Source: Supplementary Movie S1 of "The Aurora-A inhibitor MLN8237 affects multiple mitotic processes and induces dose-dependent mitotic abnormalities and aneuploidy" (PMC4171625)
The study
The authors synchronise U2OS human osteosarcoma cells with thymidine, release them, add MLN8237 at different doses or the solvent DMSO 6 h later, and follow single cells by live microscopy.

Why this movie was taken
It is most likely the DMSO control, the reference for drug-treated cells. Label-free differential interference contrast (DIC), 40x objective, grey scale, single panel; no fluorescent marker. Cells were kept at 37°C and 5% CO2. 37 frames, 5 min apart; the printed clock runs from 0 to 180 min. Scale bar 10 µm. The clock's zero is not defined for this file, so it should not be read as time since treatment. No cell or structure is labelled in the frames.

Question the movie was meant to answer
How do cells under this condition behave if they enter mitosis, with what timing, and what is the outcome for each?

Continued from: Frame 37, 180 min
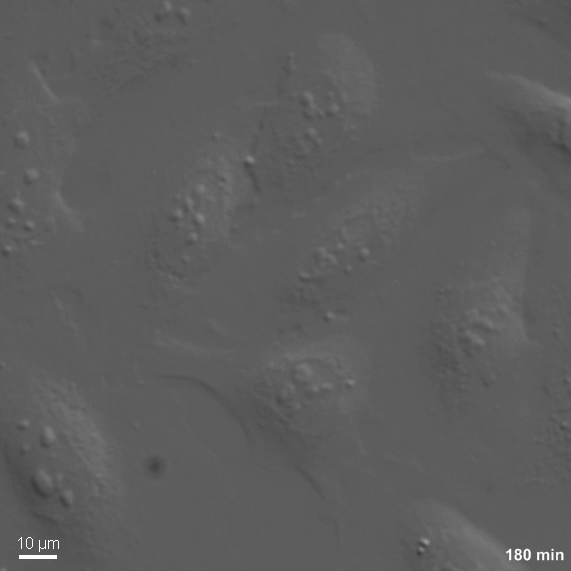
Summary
U2OS cells divide by dismantling their flat, adherent shape, building a spindle inside a tense round cortex, cleaving and respreading. Two cells did so here. The first contracted by 19 min, was rounded by 25–30 min, showed two separating bars, probably anaphase chromosomes, at 55 min and was deeply furrowed by 59 min. The second contracted at 70–75 min, was nearly circular by 85 min, showed a probable metaphase plate at 95–100 min and began cleaving by 105 min. Adhesion release and RhoA-driven cortical tension probably rounded the cells, and an equatorial actomyosin ring probably cut them. Bipolar spindles and checkpoint release are inferred from the bars, the plate and the symmetric cleavage.

Blebs accompanied both cleavages and largely went within about 10 min. The first daughters were reattaching by 70–75 min and crawled apart after 125 min. One of the second pair respread by 115 min, while its sister became fully flat only by 175 min. By 180 min all four daughters were spread and interphase-like. No other cell in view rounded.

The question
The movie answers this in good part. It shows timing and gross outcome clearly: two cells entered mitosis, and each produced two spread daughters. Contraction to cleavage took about 40 min in the first cell (clock 19–59 min) and 30–35 min in the second (70/75–105 min), without prolonged arrest. The interval from 95 to 105 min best shows alignment followed by cleavage, and 120 to 180 min the outcome. Envelope breakdown, spindle poles, segregation accuracy and abscission are not resolved, and the first cell's plate was never clear. Two cells are too few for a population estimate. The other movies of the set match the captions for drug-treated cells: one divides in three about 80 min after contracting, two round cells leave mitosis undivided after more than 110 min, and one divides out of the plane of the dish after about 50 min. By elimination and by behaviour this is the DMSO control, although no label in the movie says so.

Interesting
1. The second pair's sisters respread unequally: one was low by 115 min, while the other kept a steep edge until after 150 min. They may have inherited different adhesions or cortical tension, had unequal free space, or been born slightly tilted to the dish. In MCF10A control cells briefly tilted spindles occur, and the daughters lie side by side within about 21 min (PMC7614879). In the tilted drug-treated division one daughter stayed round on top of its sister for about 30 min. Here the plate was seen edge-on and the daughters lay side by side at 110 min, so a large tilt is unlikely. The lag is clear, its cause is not. Side-view spindle imaging, with paxillin and myosin-II reporters, could test this.

2. The first pair's lower daughter formed a concave margin (95 and 180 min) resembling and lying near its mother's at 0 min. Retained adhesions or retraction fibres may preserve the mother's footprint, as reported in other cells (PMC7614879). I have low to moderate confidence, since free space could shape it too. Integrin imaging, or laser-cutting the fibres during mitosis, would test it.

3. A bead sat where the first daughters met from about 95 min, was left between them by 145 min, then moved about 14 µm in parallel with the lower sister's crawl. It could be a midbody remnant carried on a cell margin, with abscission finished within about 85 min of furrowing; remnants can be retained, released or taken up (PMC7525647). I have moderate confidence; a faint line beside the bead could be a remaining bridge, and debris is possible. CEP55 or MKLP1 with tubulin and a membrane marker would test it.

